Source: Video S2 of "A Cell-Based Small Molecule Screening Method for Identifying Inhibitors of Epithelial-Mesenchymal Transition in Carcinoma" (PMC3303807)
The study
The authors develop an imaging screen for small molecules that inhibit epithelial-mesenchymal transition (EMT) induced by growth factors in NBT-II (Nara Bladder Tumor No. 2) carcinoma cells, measuring cell number and cell dispersion.

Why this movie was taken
It is a secondary assay, following individual epithelial colonies with one compound from a target group, PF-04217903, designed to inhibit the kinase c-MET. Cells were plated sparsely, grown into colonies for 72 h, then kept overnight in medium with test compound where used; growth factor was added before filming. Six panels, each a different colony: top row (Control), growth factor only, EGF (A), HGF (B), IGF-1 (C); bottom row, PF-04217903 plus EGF (D), HGF (E), IGF-1 (F). Greyscale transmitted-light images (they look like phase contrast); no fluorescent marker is shown. One image every 5 min for about 19 h; elapsed time is printed in each panel. Doses for this movie and the scale are not given.

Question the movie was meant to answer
How do the colonies and their cells behave under each growth factor, and does PF-04217903 change that behaviour with any of them?

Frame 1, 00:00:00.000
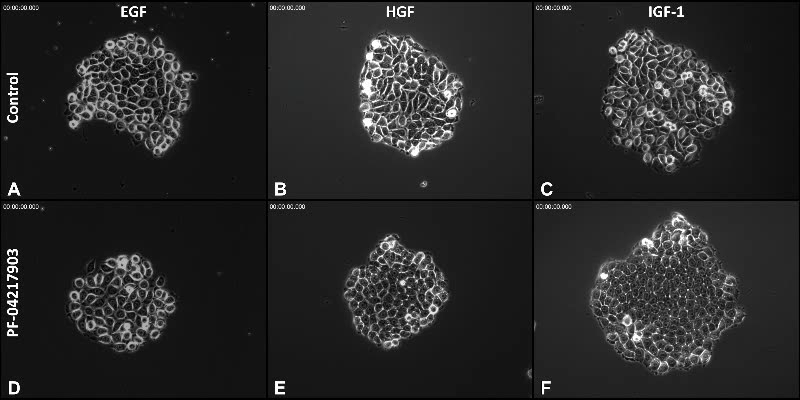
These are NBT-II bladder carcinoma cells, which grow as epithelial islands. In such epithelia, E-cadherin junctions and desmosomes couple neighbours, tie into actin and keratin, and restrain migration. From other work, EGF, HGF and IGF-1 act through separate receptor tyrosine kinases (EGFR, c-MET and IGF-1R) that converge on Ras-MAPK, PI3K and Src signalling. Those pathways can dismantle junctions, drive lamellipodia and let cells scatter, the early, motile part of EMT. PF-04217903 should block c-MET's kinase activity, so the simple prediction is that it spares EGF and IGF-1 responses and stops only HGF's, unless the other receptors rely on c-MET.

At time zero all six colonies are still cohesive, with almost no cells detached into the surrounding space. The PF-04217903/IGF-1 colony shows the epithelial state best: its interior cells are flat, polygonal and tightly packed, while its rim cells are less regular and some extend thin margins. Cells in both EGF colonies and the IGF-1 control are rounder with brighter outlines, suggesting looser or thicker packing, and many in the HGF control are elongated. Because growth factor was already present, these could be early responses or just colony differences. The very bright round cells are probably dividing or dying. Starting sizes also differ, so each colony is best compared with itself.

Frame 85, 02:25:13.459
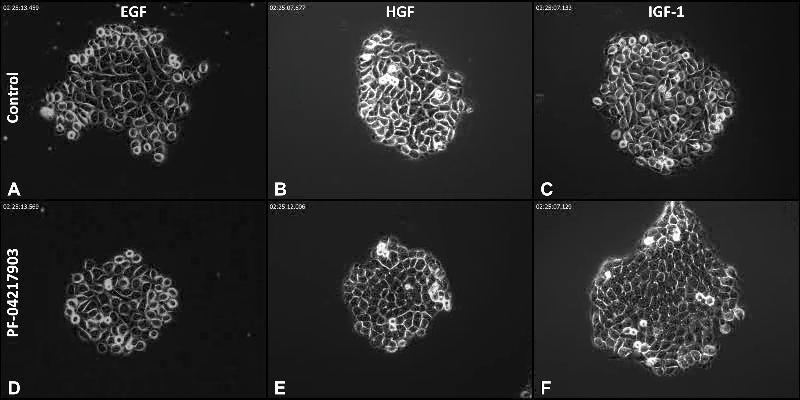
The colonies are moving collectively, with junctions largely holding, and have not yet scattered. EGF's effect is clearest. The control colony pushes out several lobes while cells between them stretch into long, flat shapes, as expected if outward-crawling rim cells pull on neighbours they are still joined to. Rac-driven lamellipodia and actomyosin probably supply that force. The bright clump at its left lobe and the small cell at the HGF colony's right edge both arrived from outside, so neither is an escaping cell.

With PF-04217903, EGF cells shuffle about as fast as those in the EGF control, but their colony gains only about 10% in area against roughly a quarter or more, so motility is spared even though spreading lags. The HGF colony stays compact and polygonal, but its HGF-only counterpart has barely spread either, so c-MET inhibition cannot be judged yet. The drug-treated IGF-1 colony draws out a tapering tip that leaves the field by about 70 min, and interior cells lengthen toward it, although most of its sheet hardly moves. Collective movement is therefore still possible under the drug; an unseen neighbouring colony might be pulling. IGF-1 control cells rearrange with little net spread.

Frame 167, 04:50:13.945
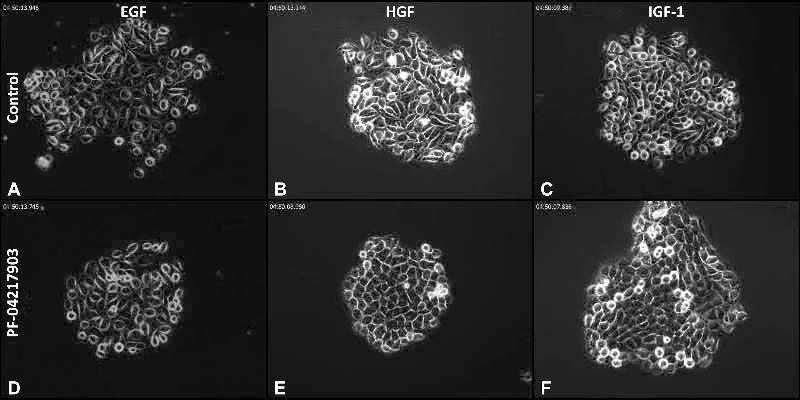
Junctions are now loosening under EGF. In the EGF control, the sheet between the lobes breaks into separately outlined cells with gaps, and a few rim cells are barely attached, so collective spreading is turning into early scattering. EGF cells with PF-04217903 also lengthen and separate, and their colony expands by about a fifth, the same fraction as the control, so its earlier lag looks like a delay rather than a block.

HGF now shows a contrast. Without drug, cells stay spindle-shaped, swirl past one another and roughen the rim as the colony widens by about a quarter; with drug, they keep a stable polygonal mosaic, gain only about 7% in area and move about a third as fast. That fits c-MET blockade preserving junctional tension, although these colonies differed from the start.

IGF-1 control cells loosen and exchange places, but a lower protrusion extends and then retracts, so little net advance results there. In the drug-treated IGF-1 colony the neck broadens while bright round cells multiply, many paired. One early pair disappears into the sheet, as flattening daughters would, so mitosis probably explains many of them; IGF-1's mitogenic signalling may contribute.

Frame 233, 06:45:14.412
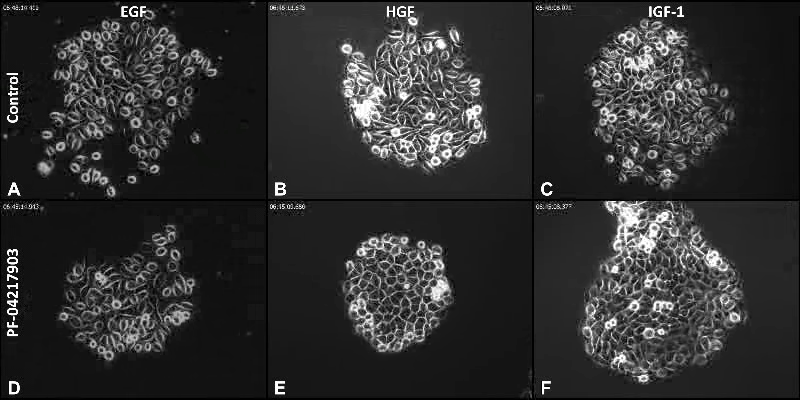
EGF control cells are now scattering. The left lobe draws back into the main mass, while lower cells break contact and form a loose group, first strung in a row, and another sits alone off the right rim. Adhesion seems weak enough for cells to let go, though most still stay near neighbours. With PF-04217903, EGF cells also separate and push a small chain outward, so this response does not appear to need c-MET activity.

HGF control cells now protrude singly from the upper rim and leave gaps behind them. Under the drug, the HGF colony does the opposite: its upper notch closes and its rim rounds up, consistent with intact junctions and a contractile margin.

IGF-1 control cells extend another lower lobe, but this time neighbours fill in beside it, giving modest net spread with looser packing. In the drug-treated IGF-1 colony, many bright round cells disappear back into a polygonal sheet, strengthening the mitosis reading, and the stretched right flank relaxes.

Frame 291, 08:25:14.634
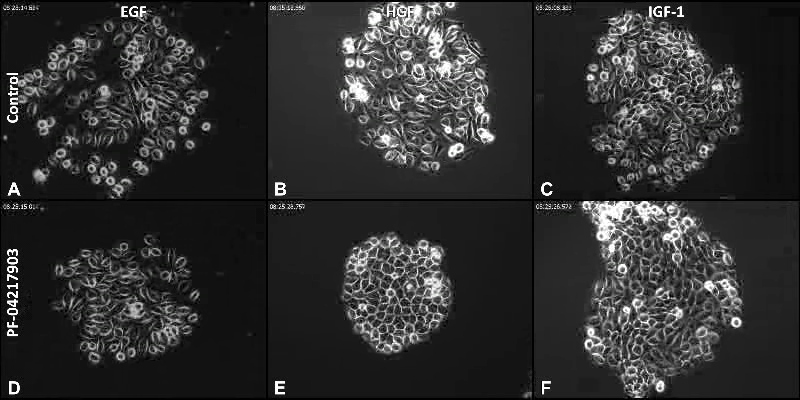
EGF cells are now dispersing from within as well as from the rim. In the EGF control, cells crawl outward again on the left while a large gap opens behind them, so neighbours there are letting go as they move apart. With PF-04217903, the outward chain first rejoins the EGF colony, then the colony spreads again with wider spaces. Contacts are therefore weak but can re-form, and the drug still does not prevent loosening.

HGF control cells advance across the upper rim and separate inside, with gaps that open and shift as cells exchange places. Under the drug, the HGF colony's upper notch partly reopens, correcting any impression of lasting closure, yet its polygonal cells stay joined. This strengthens the case for c-MET blockade.

IGF-1 control cells reshuffle and spread at the same time: their colony gains roughly 15% in area, about as much as the HGF control, pushing out on both flanks and at the top while neighbours stay close. In the drug-treated IGF-1 colony, a cohesive lobe pushes from the lower rim and some interior cells lengthen, probably collective migration that does not require c-MET activity.

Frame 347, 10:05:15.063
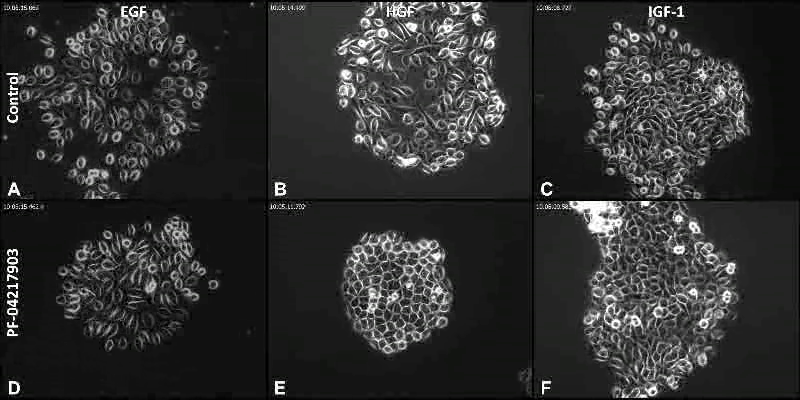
HGF control cells are pulling apart in their interior. They thin out in the centre and crowd toward the rim, so the colony becomes ring-like, with flat, isolated cells around an irregular gap that opens after about 09:30. Outward crawling with weakened junctions would produce this; a few cells slip away from the right rim, but most stay nearby. Under PF-04217903, the HGF colony barely changes, keeping its polygonal mosaic and outline, so blocking c-MET remains the simplest explanation. A few bright, partly paired interior cells are probably dividing.

EGF control cells refill the left gap within about 30 minutes, then open others toward the centre and right, so their contacts fail and re-form locally. EGF cells with drug draw together, then push out an upper-right lobe and shed one cell. They move at least as fast as the untreated EGF cells, so motility persists.

IGF-1 control cells pack into a tighter interior while rim cells loosen and the lower edge advances. In the drug-treated IGF-1 colony, the lower lobe broadens, with elongated cells fanning into it, while the upper sheet stays polygonal.

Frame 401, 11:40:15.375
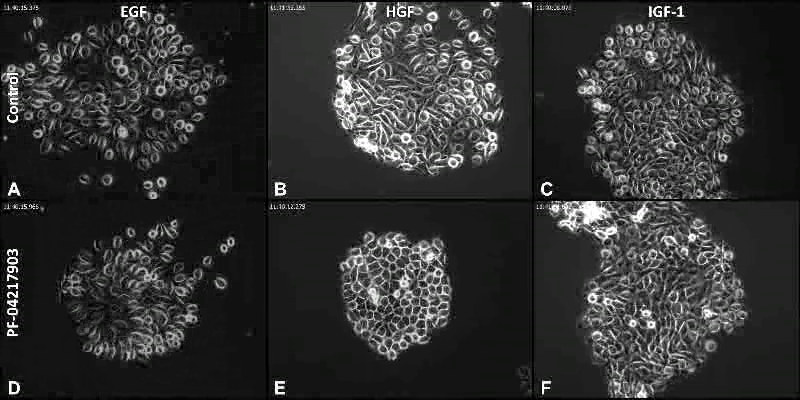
HGF control cells remain highly motile but have not dispersed irreversibly. They crawl back into the empty centre within about 45 minutes, then stream past one another as spindle-shaped cells, packing most tightly toward the lower left while a smaller loose patch opens at the lower right. The ring was transient, so weak, renewable contacts fit better than outright loss of adhesion. Under PF-04217903, HGF cells still hold their polygonal mosaic, with only small rim changes, as expected if c-MET drives this motility.

EGF control cells mostly draw together or extend left, leaving a few isolated below. With drug, EGF cells stretch radially around a sparse interior, and several stand clear of the upper-right rim, now the strongest sign that EGF-driven detachment does not need c-MET activity.

IGF-1 control cells pull in their right lobe, then loosen in the upper interior. Three of them stand just off the upper rim from about 10:20 and are back against it by about 11:00, so IGF-1 can also weaken contacts briefly. In the drug-treated IGF-1 colony, elongation spreads into the formerly polygonal sheet, which stays largely cohesive, so the drug does not freeze cell shape.

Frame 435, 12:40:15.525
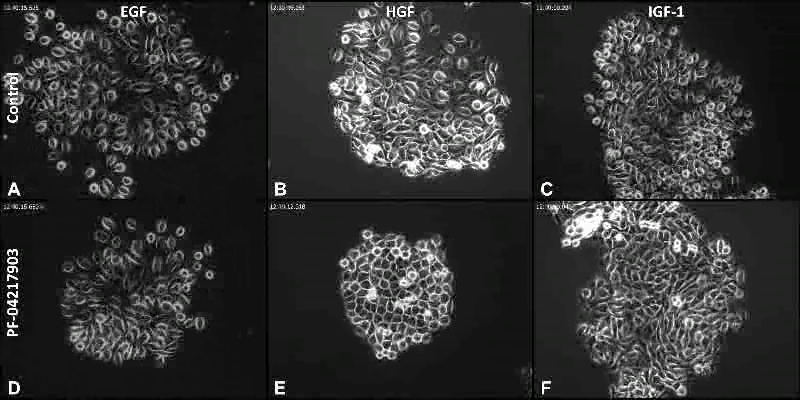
Weak contacts are letting cells separate and regroup, rather than disperse steadily. In the EGF control, lower cells string out from the main mass, then gather as a loose cluster close beneath it, while the interior thins toward the right. EGF cells with PF-04217903 do much the same: the outlying right-hand cells end nearer the colony, but the upper rim breaks into single cells as the lower part packs tightly. Separation without c-MET activity therefore remains the best reading.

HGF control cells fill the lower-right patch within about 10 minutes, then thin out above and crowd along the lower rim, probably because they crawl persistently and renew contacts. Under the drug, HGF cells keep their joined mosaic, so the contrast persists.

IGF-1 control cells fill the loose upper interior while a sparser region develops near the centre, and the left rim straightens. In the drug-treated IGF-1 colony, cells stay largely joined and elongated; several bright left-flank cells are no longer distinct and others, partly paired, appear at the upper right, compatible with continuing division.

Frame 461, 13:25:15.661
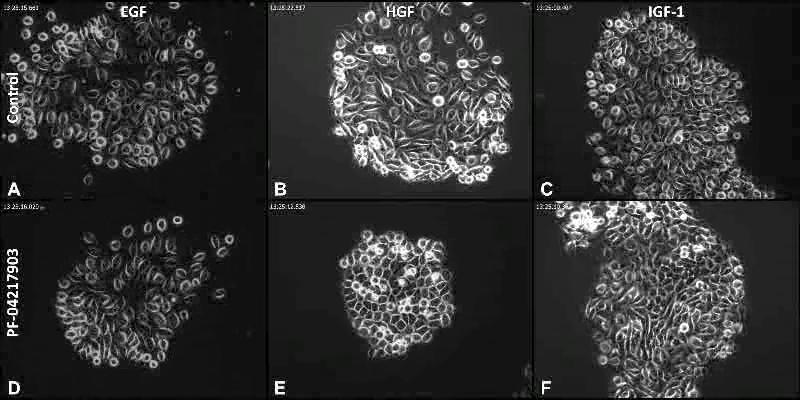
HGF control cells are opening their colony from within again. A fan of long spindle cells forms left of centre by about 13:00, then these cells spread apart across the interior while others crowd and align along the lower rim. Recurrence of this pattern supports persistent crawling with weak contacts, with the rim probably still held together by residual adhesion.

Under PF-04217903, HGF cells still do not disperse, but many round up and brighten, especially in the upper half. Shared polygonal borders persist around them, and the colony's area and slow internal movement do not change, so crowding or division seems likelier than loosening, although a focus shift could contribute.

EGF control cells below largely rejoin the main mass by about 13:10, leaving one outlier. EGF cells with drug instead extend to the upper right, where several stand apart, so detachment continues without c-MET activity.

IGF-1 control cells close their sparse centre and advance at the lower right. In the drug-treated IGF-1 colony, neighbouring elongated cells align in parallel below, suggesting coordinated migration, while the bright upper-left clump shrinks, perhaps as cells flatten.

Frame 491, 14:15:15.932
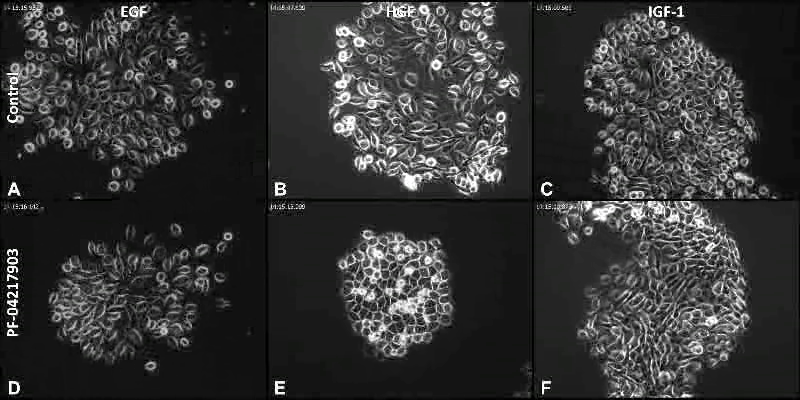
HGF control cells repeat their cycle of emptying and refilling. By about 13:50 they have crowded into a ring around a sparse centre; spindle cells then spread back through the lower interior by 14:00. This time the rim weakens too: cells jut singly from both flanks and a break opens on the right, so residual rim adhesion looks less secure than I suggested. Under PF-04217903, HGF cells keep their outline and sharply polygonal contacts, while bright rounded cells collect centrally.

EGF control cells close their central gap, while some separate at the right and a rim cell joins the lower outlier. With drug, EGF cells remain scattered at the upper right and another stands free below, so c-MET activity still appears dispensable.

IGF-1 control cells fill in their right shoulder. In the drug-treated IGF-1 colony, the bright clump breaks into separate cells, so flattening alone does not explain its shrinkage. A left notch deepens while upper-right cells elongate and align along the rim, probably migrating together.

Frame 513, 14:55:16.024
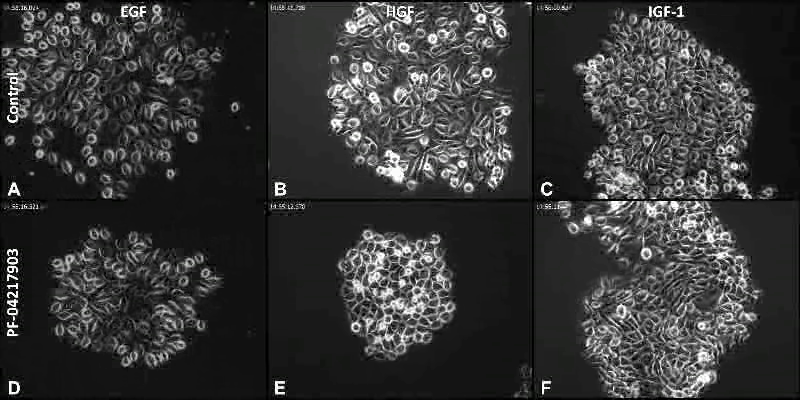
HGF control cells are refilling their colony again. By about 14:25 long spindle cells stream inward from the left rim and bundle at the lower right. The bundle then breaks into shorter, separate cells as others spread across the sparse centre, and the cell jutting from the left flank pulls back. My concern about a failing rim therefore needs softening: it loosens but recovers, as renewable adhesion would allow. Under PF-04217903, HGF cells keep their outline and polygonal contacts while the bright central cluster breaks up into scattered cells, probably some flattening after division.

EGF control cells loosen along the lower rim, and one cell leaves the right flank. With drug, EGF outliers at the upper right and below instead return, forming a rounder colony with a sparse centre, so this scattering too is reversible.

IGF-1 control cells crowd at the lower left. In the drug-treated IGF-1 colony, the aligned upper-right cells shorten and a sparse patch opens beside the right flank, suggesting that coordinated migration there is giving way to local rearrangement.

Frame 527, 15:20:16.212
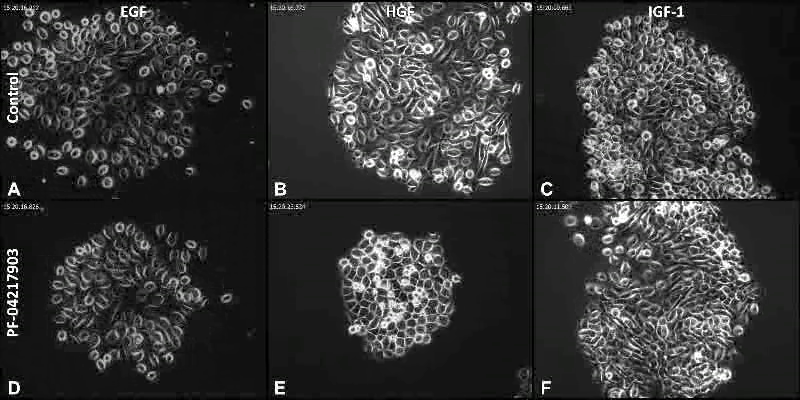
HGF control cells finish refilling their sparse centre by about 15:10, then pack into a tighter patch left of centre while long spindle cells align at the lower right. One cell juts from the right flank again. Packing and elongation in the same colony suit persistent crawling with locally renewed contacts. Under PF-04217903, HGF cells keep their outline and polygonal contacts. Their bright cells gather into a loose band, but a single cell bulging from the right rim is the only hint of protrusion.

EGF cells with drug round up their colony further, then send cells out on the right, one of them detached by about 15:15, so their return was brief and release still does not need c-MET activity. EGF control's right-hand outlier drifts farther away.

IGF-1 control cells fill the left-rim indentation. In the drug-treated IGF-1 colony, the right-flank patch closes and elongated cells again align across the sheet, so my suggestion that coordination was fading was premature. Cells from both sides also narrow the left notch, with those above it loosely separated.

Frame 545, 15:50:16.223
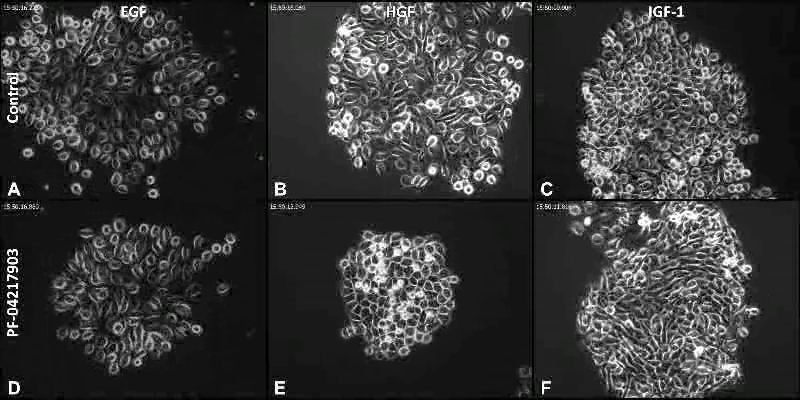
IGF-1 cells under PF-04217903 are now moving most collectively. The loose cells above the left notch join the sheet by about 15:40, leaving a smoother concave rim, and elongated cells align in sweeping arcs across the colony. Such long-range alignment probably reflects neighbours transmitting pull through intact contacts, which does not require c-MET activity.

HGF control cells break up both their tight patch and the lower-right bundle by about 15:30, spread more evenly, then thin out near the lower rim as several round cells cluster at its edge. Local packing and alignment thus last only tens of minutes. Under PF-04217903, HGF cells keep their outline and polygonal contacts, and the bulging right-rim cell does not escape.

EGF cells with drug partly fill their sparse centre, then string several cells outward at the upper right, so separation has resumed. EGF control cells also fill their centre, while a few stay isolated below.

IGF-1 control cells draw in the lower-right lobe, giving no net spread.

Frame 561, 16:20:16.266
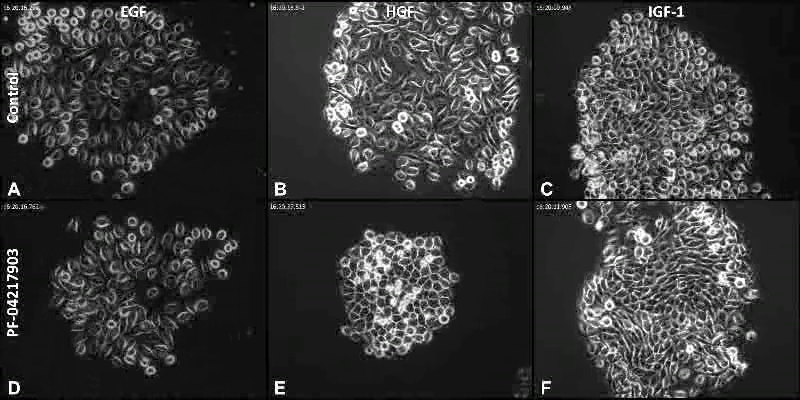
HGF control cells are emptying their interior once more. Between 15:50 and 16:05 they thin out left of centre and stream as long spindles along the right side, then spread out again by 16:20, again consistent with persistent crawling and short-lived contacts. Round cells from the lower rim gather along the lower-right flank; some are paired, so division could contribute. Under PF-04217903, HGF cells keep their outline and polygonal contacts, still showing almost no migration.

EGF control cells form a ring around a sparse centre, yet the right-hand outlier moves steadily back and nearly reaches the rim, so its separation was not a lasting escape. EGF cells with drug pack their centre by about 16:05, then open a gap right of centre, while the upper-right string gathers into a loose arc. This dynamic loosening still does not need c-MET activity.

In the drug-treated IGF-1 colony, aligned cells keep curving through the sheet, but the lower-right rim loosens into separate cells, so cohesion varies locally. IGF-1 control cells gain little area; only a small clump bulges at the lower left.

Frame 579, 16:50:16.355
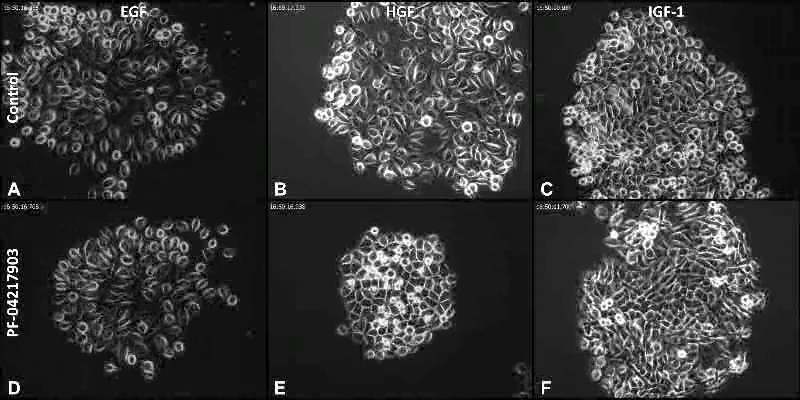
IGF-1 cells under PF-04217903 are losing their long-range alignment. The sweeping arcs break into shorter, variously oriented groups by about 16:40, with polygonal packing returning at centre-left. A bright upper-left clump gathers above the left notch, which becomes sharper as spindle cells reach into it. Coordinated pull is therefore temporary, although the sheet mostly stays joined.

HGF control cells thin out again at the upper left while gathering into a lower-right clump, and a few push beyond the left rim. One interior cell turns round and bright by about 16:40 and stays so, probably entering mitosis. Under PF-04217903, HGF cells keep their outline and polygonal contacts.

EGF control cells fill much of the ring's sparse centre, while several remain loosely strung below. With drug, the EGF arc splits into separate upper-right and right-hand cells around a rounder colony, so detachment again proceeds without c-MET activity.

IGF-1 control cells push the lower-left rim out slightly, with limited spread.

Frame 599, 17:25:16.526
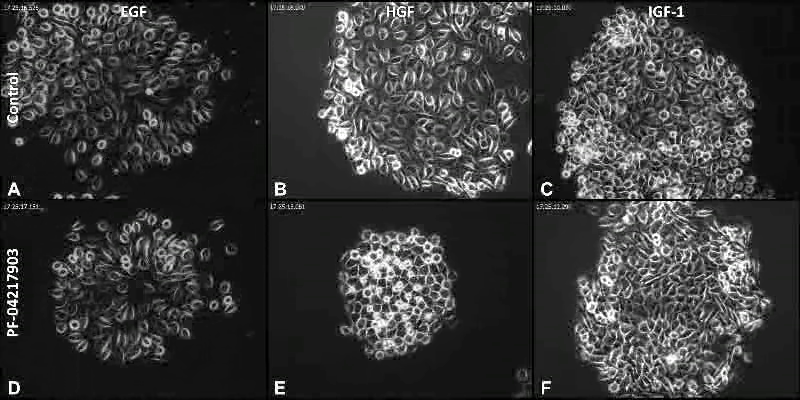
IGF-1 cells under PF-04217903 are closing their left notch by collective rearrangement. The bright clump above it spreads into the sheet by about 17:15, leaving a nearly continuous left flank, while other cells crowd along the right. A lower-right gap opens around 17:00 and then narrows. Contacts can therefore be remade without c-MET activity, with crawling and junctional pull probably both contributing.

EGF cells with drug form a rosette, with elongated cells pointing away from a sparse centre. The lower stragglers draw in, but a small group stands off the right rim, so release and recapture continue together. EGF control cells likewise string out below, and one separates at the right.

HGF control cells break up their lower-right clump and spread more evenly inside, while others line the lower rim. The bright round interior cell is no longer distinct by 17:20, compatible with completed mitosis. Under drug, HGF cells keep their outline and polygonal contacts.

IGF-1 control cells loosen centrally and crowd at the lower left, and their colony gains about 5% in area within 35 minutes, so it is spreading without shedding cells.

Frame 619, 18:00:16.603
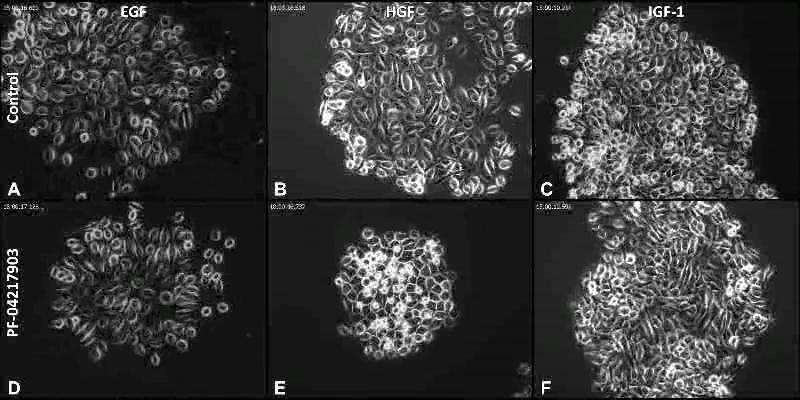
HGF control cells are reopening their interior, now at the upper right. From about 17:40 they pull away from that area, leaving an irregular space with few cells by 18:00, while one stands off the right flank and the lower-right rim gains breaks. Persistent crawling outpacing contact renewal probably explains this. Under PF-04217903, HGF cells keep their polygonal contacts and outline; the few bulging at the rim do not leave.

EGF cells with drug fill their rosette's centre by about 17:50 yet stay radially elongated. A short chain projects from the top and the right-hand outliers form a looser string, so release still proceeds without c-MET activity. EGF control cells rejoin the right-hand straggler as the rim advances, but scatter further below.

In the drug-treated IGF-1 colony, central cells realign into parallel arrays while the left notch deepens again, so its closure was temporary. The lower-right gap fills. IGF-1 control cells pack their centre, one cell separates from the left rim, and the colony again gains about 5% in area.

